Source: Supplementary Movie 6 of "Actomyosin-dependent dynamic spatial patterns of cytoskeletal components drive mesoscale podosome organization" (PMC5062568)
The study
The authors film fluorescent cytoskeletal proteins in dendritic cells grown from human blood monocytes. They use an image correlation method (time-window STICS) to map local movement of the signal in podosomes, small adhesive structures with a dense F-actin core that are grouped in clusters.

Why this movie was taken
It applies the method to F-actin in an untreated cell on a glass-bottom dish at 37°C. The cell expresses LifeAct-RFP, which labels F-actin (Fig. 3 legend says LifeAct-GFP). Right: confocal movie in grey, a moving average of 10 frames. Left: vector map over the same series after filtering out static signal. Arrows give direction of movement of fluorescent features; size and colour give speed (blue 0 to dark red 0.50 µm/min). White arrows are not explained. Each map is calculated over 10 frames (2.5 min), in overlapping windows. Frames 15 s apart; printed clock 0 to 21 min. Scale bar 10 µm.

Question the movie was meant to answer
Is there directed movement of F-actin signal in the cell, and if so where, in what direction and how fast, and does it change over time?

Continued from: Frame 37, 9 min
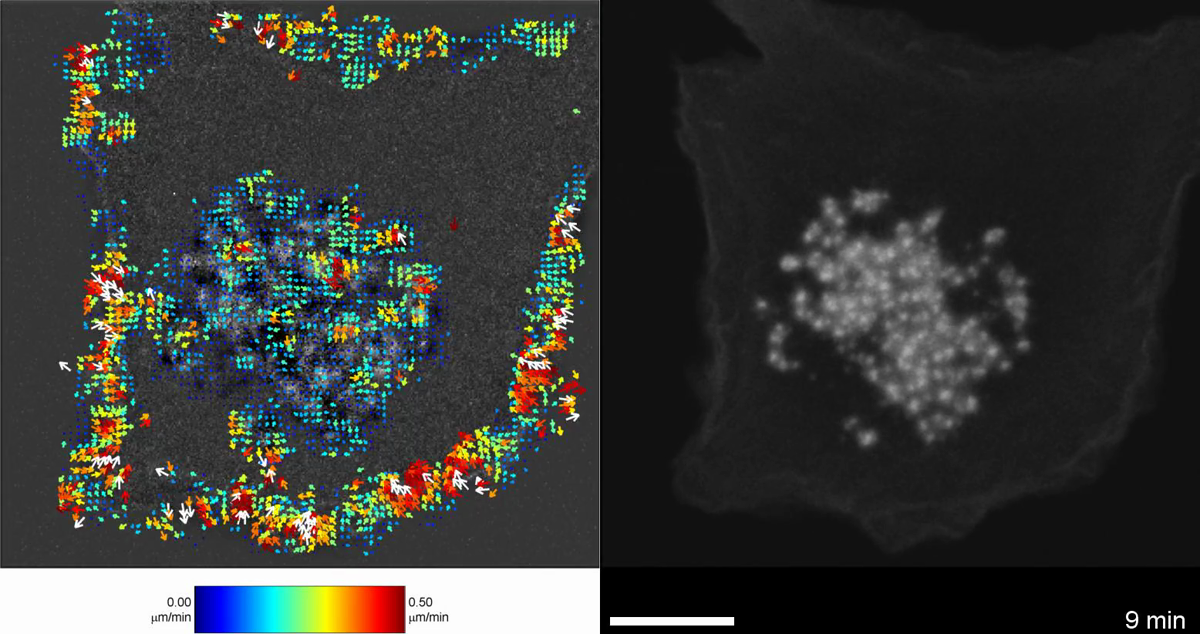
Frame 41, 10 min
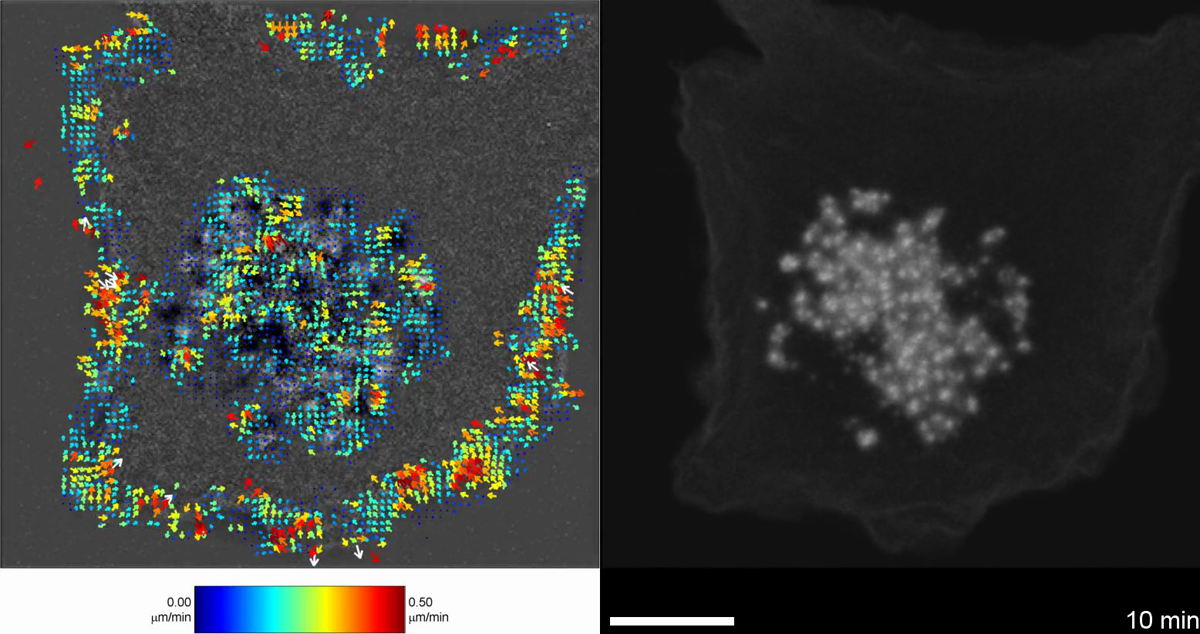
The cell lets its margin flow subside along the left, lower and lower-right edges, although inward motion continues at lower speed. White arrows become scarce on all sides, the lower-left and upper-left edges fall to intermediate speed, and the lower-right band shrinks to separate patches; the top and mid-right change less. Polymerization, contraction or both have probably eased over much of the edge, which hints at some shared influence on top of the local control I have favoured. The mid-left patch is the most durable remnant on that side. Fast outward vectors now persist at the lower rim, and thin lobes there advance by up to about 1 µm, so the edge protrudes while the inward flow behind it slackens.

The podosome cluster stays comparatively lively at intermediate speed. The upper-right interior patch fades and the outlying upper-right group slows later; a short fast patch comes and goes in the upper interior, and a small one appears late on the lower-right flank. The small group below is almost reduced to one core, and the outlying left podosome fades further. Remaining cores keep their positions, fitting turnover in place or small pulls. The fast vectors between the small group and the margin largely disappear, so they were transient or noise.

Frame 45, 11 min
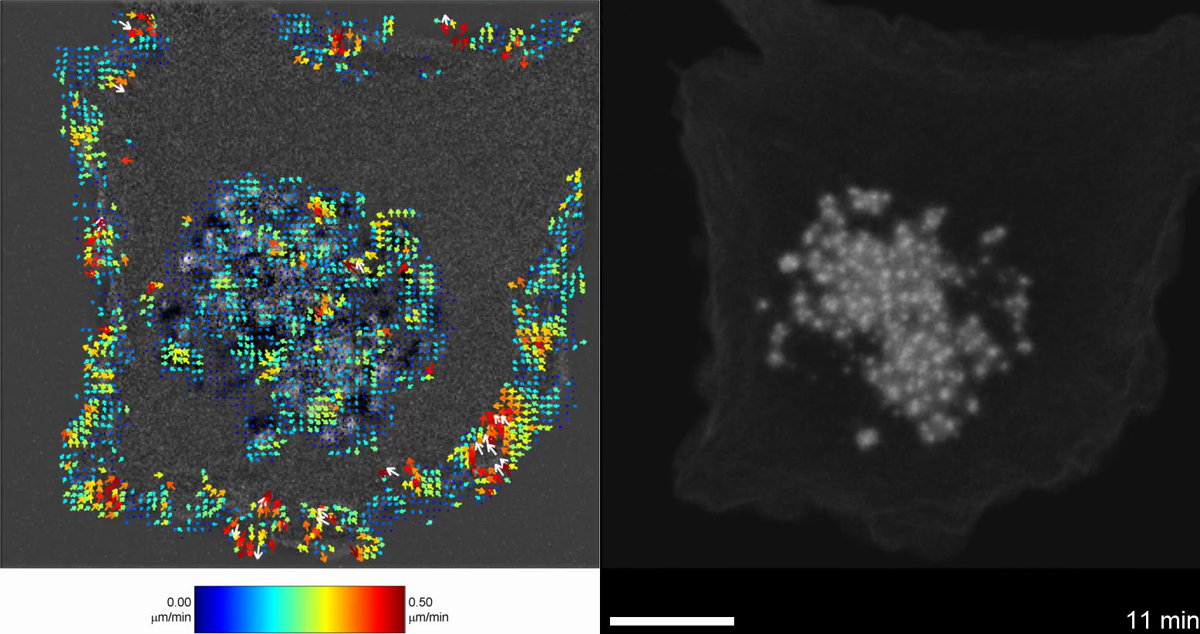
The cell concentrates its fast actin flow again at the lower-right margin while the left side quiets, so the widespread easing I took as a hint of a shared influence now looks more like staggered local cycles. The lower-right patch densifies step by step and gains inward-pointing white arrows, whereas flow midway up the right edge slows. The mid-left patch breaks up, and a smaller inward patch forms at the lower-left corner. At the lower middle edge, fast vectors end up pointing both inward and outward within a few micrometres. The rim there protrudes by up to about 0.9 µm as a thin lobe, with brighter actin bands behind it, so outward growth and inward band movement together explain the mixture better than steady retrograde flow.

In the podosome cluster, the small group below the cluster is now a single core, and the chain on the right flank dims. The fast patch at an outlying podosome on the lower-left flank slows late, as that podosome loses about a quarter of its signal, probably through disassembly. A patch in the lower interior instead holds similarly directed, intermediate movement through most of the interval, from a modest shared pull or uneven core turnover. The end maps share about six of ten frames.

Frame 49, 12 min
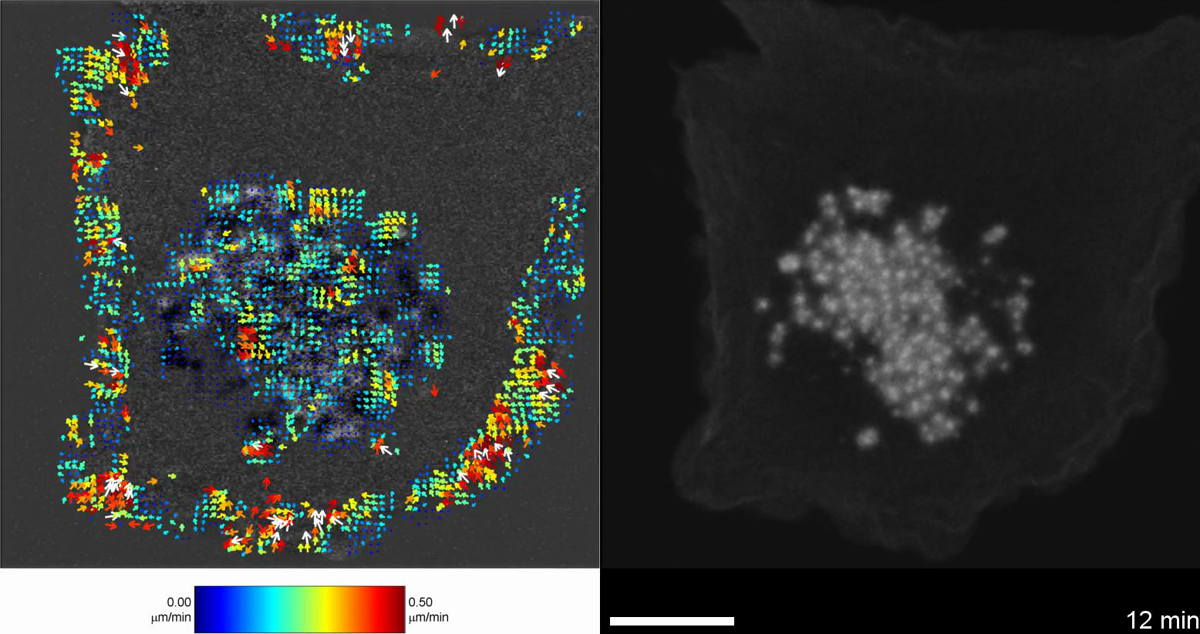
The cell renews inward actin flow along several stretches of margin at once. The lower-left corner gains inward-pointing white arrows step by step, the upper-left corner speeds up, and the lower-right band extends up the right edge into a second fast patch. This near-synchrony reopens the possibility of a shared influence, such as a change in overall contractility, although quieter stretches between the patches still point to local control. Part of the top margin instead moves outward by up to about 0.8 µm, with some outward vectors. At the lower middle edge, the mixed directions resolve into mostly inward flow, with a few outward vectors left at the rim. A ruffle folding back could do this, but so could resumed retrograde flow.

In the podosome cluster, a patch on the left flank of the core field accelerates progressively, while one in the upper-right interior peaks and fades. The single core below the cluster shifts from intermediate to fast, mainly sideways vectors without clear displacement, so uneven actin turnover is as plausible as a pull. An outlying podosome on the lower-left flank loses more than a third of its signal. The end maps share about six of ten frames.

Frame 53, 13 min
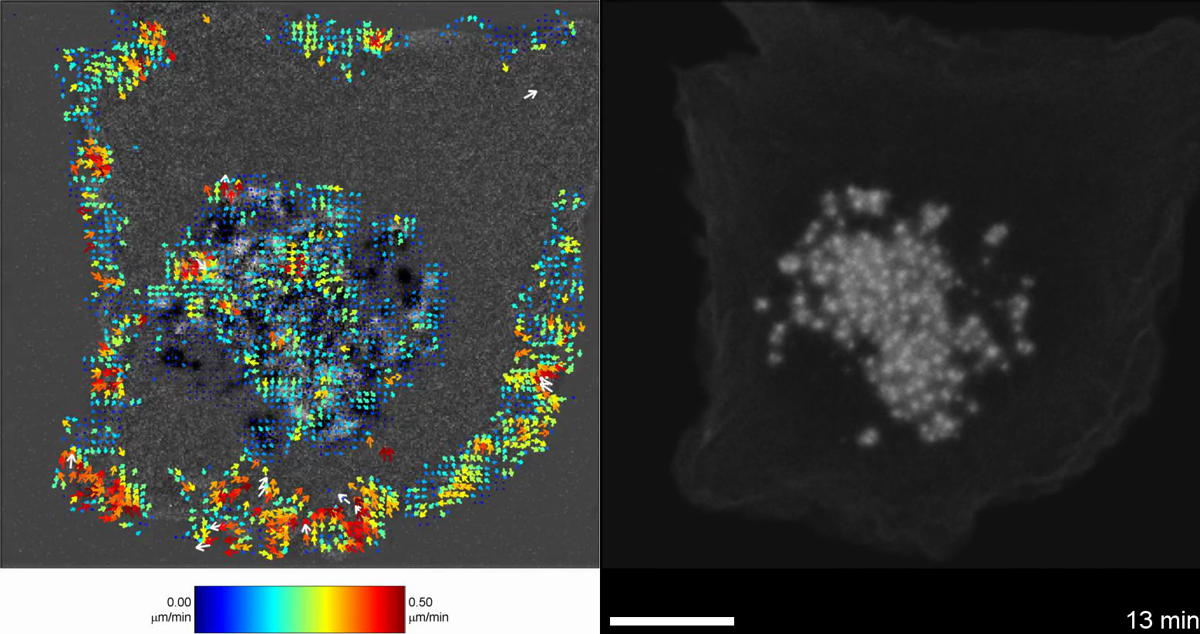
The cell now spreads fast actin movement along its lower edge while flow relaxes at the lower right, the upper-left corner and the top. This divergence weakens the shared influence I raised last time and again favours local control. The lower-edge patches merge into a broader fast zone without gaining white arrows, so more of the edge is engaged rather than moving faster. Many vectors there point inward, but others run sideways or outward at the rim. Toward the left, thin lobes advance by up to about 1.3 µm and fill the gap between them, while actin bands behind the rim move inward, so protrusion is mixed with ruffling or retrograde flow.

In the podosome cluster, the left-flank patch fades. The core below falls back to slow movement, in place but slightly dimmer, so uneven turnover explains its brief vectors as well as a reversible pull. An upper-left podosome at the cluster border instead accelerates and stays fast, while a smaller patch builds in the upper interior. Without clear core displacement, actin turnover within these podosomes is as plausible as actomyosin pulling. The end maps share about six of ten frames.

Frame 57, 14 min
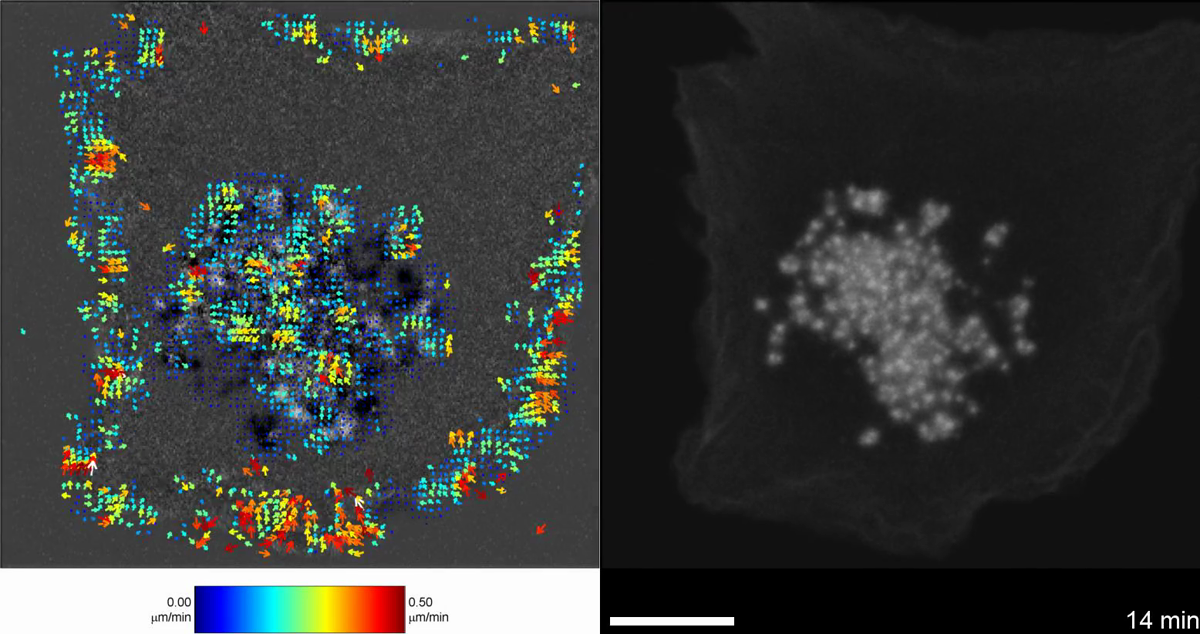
The cell pulses fast actin flow along its lower edge, then confines it to the lower middle. White arrows multiply there, mainly inward but with some sideways, and become scarce by the end, while the lower-left corner drops largely to intermediate speed. A patch low on the left margin likewise peaks and eases. Meanwhile, the right edge develops a fast, mostly inward band about midway up as the lower right slows, and part of the right rim pushes out by up to about 1.2 µm. These differently timed surges again favour local control; local protrusion with ruffling or retrograde flow behind the rim could produce them.

In the podosome cluster, the fast left-border patch shrinks to a few vectors and the upper-left podosome calms after losing about a fifth of its signal. Activity builds instead in the central and lower core field, where a small aligned band and a more mixed-direction patch emerge. The aligned band could reflect a shared actomyosin pull, whereas the mixed patch fits uneven turnover better, because cores in the lower-right interior are dimming there. Most cores keep their positions. The end maps share about six of ten frames.

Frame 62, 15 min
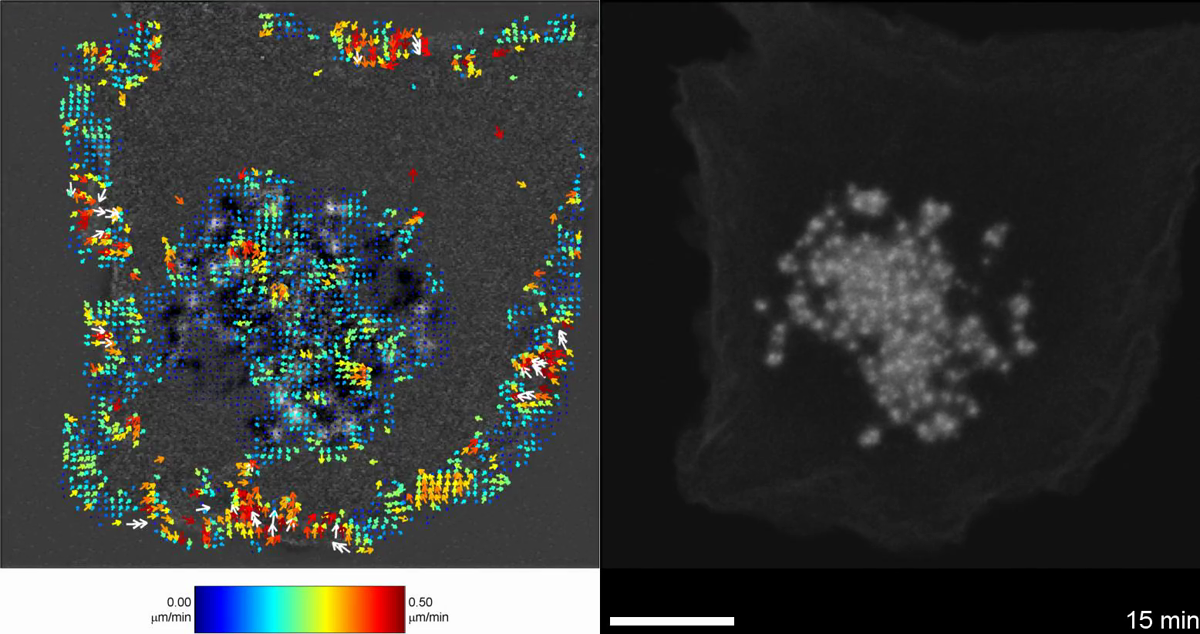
The cell brings top-speed actin vectors to stretches of all four margins almost together, which challenges my emphasis on local control. The mid-right patch builds first. White arrows then appear or multiply late at the top, left, right and lower edges, most pointing toward the interior, although fast movement as a whole grows mainly at the top and left. Uniform stage drift would give one shared direction, so a brief rise in overall actomyosin contractility, or ruffles folding inward, is more likely; a focus shift could contribute. Local differences remain: the lower-left corner stays fast, then slows late, and some lower-edge vectors briefly point outward. Lobes on the left, lower and right edges push out by about 1 µm while the mean outline hardly changes, so a cell-wide contraction is not shrinking the cell.

In the podosome cluster, a gap opens in the lower-right interior as cores there lose about a quarter of their signal. The small fast patches that persist at this spot probably report that loss. The central aligned band breaks up, and other small patches emerge in the upper-left core field, where border podosomes also dim. Remaining cores hold their positions. The end maps share about half their frames.

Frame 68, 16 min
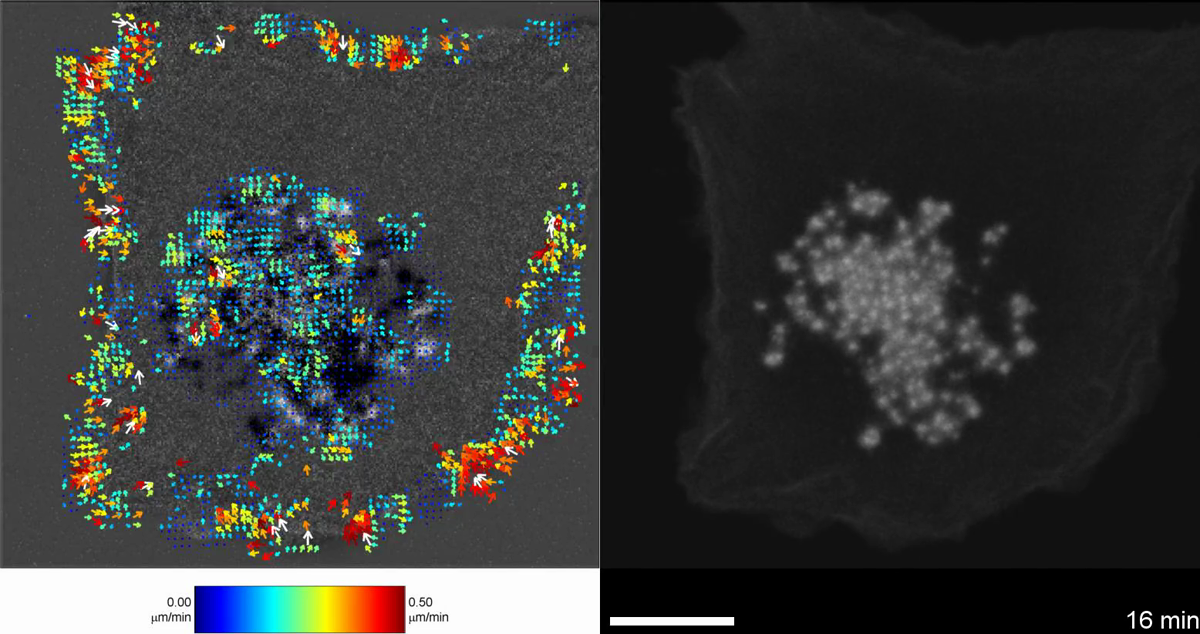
The cell shifts its fast actin flow from midway up the right edge to the lower-right margin, so the near-synchronous surge I noted last time breaks up again into staggered local activity. The lower-right patch first slackens slightly, then climbs to the top of the scale with inward-pointing white arrows, while the mid-right patch fades in place. Neighbouring bursts of retrograde flow or ruffling explain this well; a wave travelling sideways is possible, but fast vectors do not clearly move through the stretch between them. The upper-left corner accelerates too, a lobe on the mid-left edge draws back by up to about 1 µm, and the lower edge shrinks from a broad fast zone to separate patches.

The podosome cluster is remodelled at its lower end. The gap in the lower-right interior deepens and the neighbouring waist thins, while podosomes on the lower-right flank and at the lower border brighten, leaving a lobe that curves around a sparse centre. Fast, mostly sideways vectors at the lower border accompany this, then slow. Small patches emerge late on the left flank and in the upper-right interior. F-actin is thus lost in one place and assembled in another; pulls remain possible. The end maps share only about four of ten frames.

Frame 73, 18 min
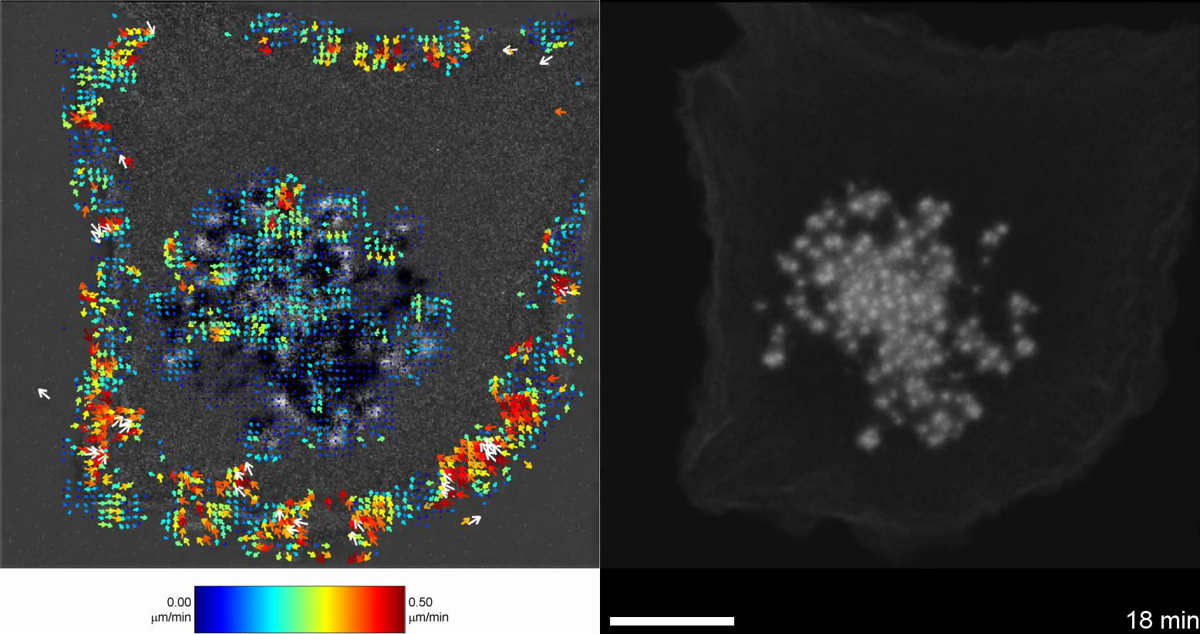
The cell concentrates its fast actin flow along the lower half of its margin while the upper-left corner relaxes. On the lower left, a mostly inward streak merges with fast movement at the rim into one dense patch, yet the corner just below it slows. The separate lower-edge patches broaden, partly rejoin and reach farther inward, with mixed directions. Inward-travelling ruffles, or retrograde flow drawing in faint actin behind the rim, could explain this. The lower-right band stays fast and lengthens up the right edge late. Neighbouring stretches again diverge, favouring local control. A few isolated fast vectors fall outside the cell, so single arrows elsewhere may also be false matches.

In the podosome cluster, the left-flank and upper-right interior patches lose speed and the lower border quiets, so those bursts lasted only minutes. A small fast patch builds near the upper border instead. Remodelling continues with few fast vectors: the waist above the lower lobe loses about a quarter of its signal and the left side of that lobe dims, while a crescent of podosomes at the upper-left border brightens. Large intensity changes in place therefore need not appear as fast movement. The end maps share about half their frames.

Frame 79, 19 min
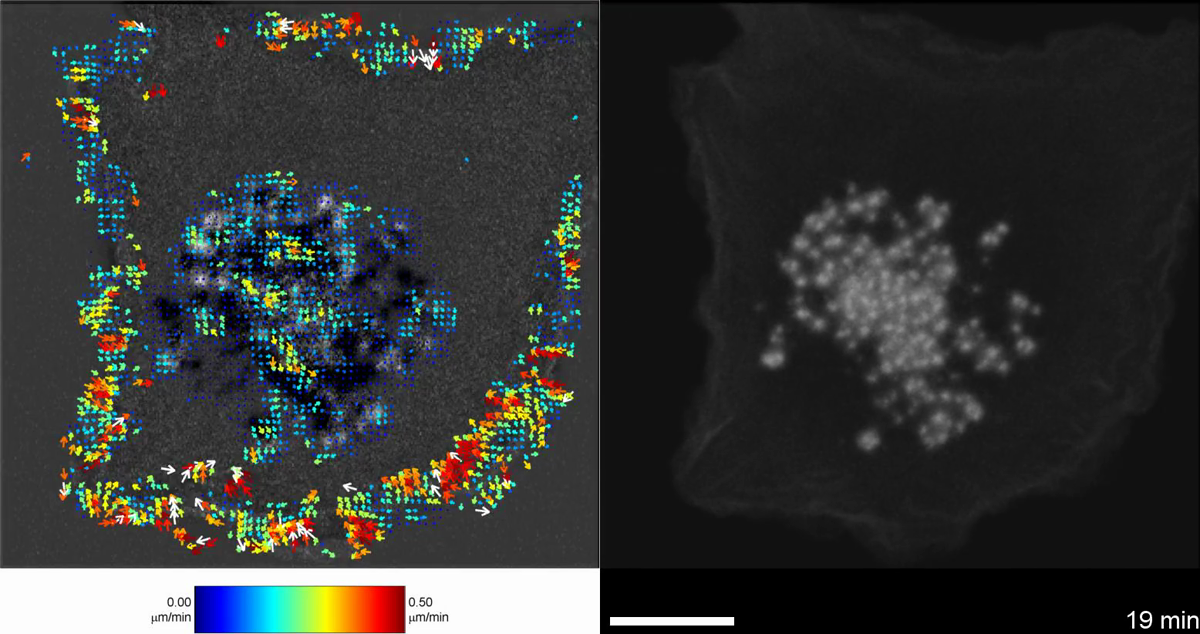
The cell hands fast actin movement from its lower-left margin to the corner just below. The dense patch drops mostly to intermediate speed as inward vectors strengthen at the corner, reversing the slowing I noted last time. Neighbouring bursts of polymerization or contraction could do this, as could a ruffle travelling along the edge. Along the lower edge, a fast patch persists several micrometres behind the rim, first mainly inward, then mixed, on faint actin bands there; an inward-travelling ruffle fits this at least as well as steady retrograde flow, and thin lobes protrude beyond the bands. The lower-right band peaks, then loses most white arrows, while the top margin gains inward ones late.

In the podosome cluster, the upper-border patch fades. An aligned patch builds in the lower core field, pointing toward the lower lobe, peaks with a few white arrows, then slows. Just ahead of it the waist thins further and several cores lose most of their F-actin, nearly detaching the lower lobe. Uneven turnover at this edge of dissolution probably contributes to the vectors, though a brief shared actomyosin pull remains possible. The crescent at the upper-left border keeps brightening. The end maps share only about four of ten frames.

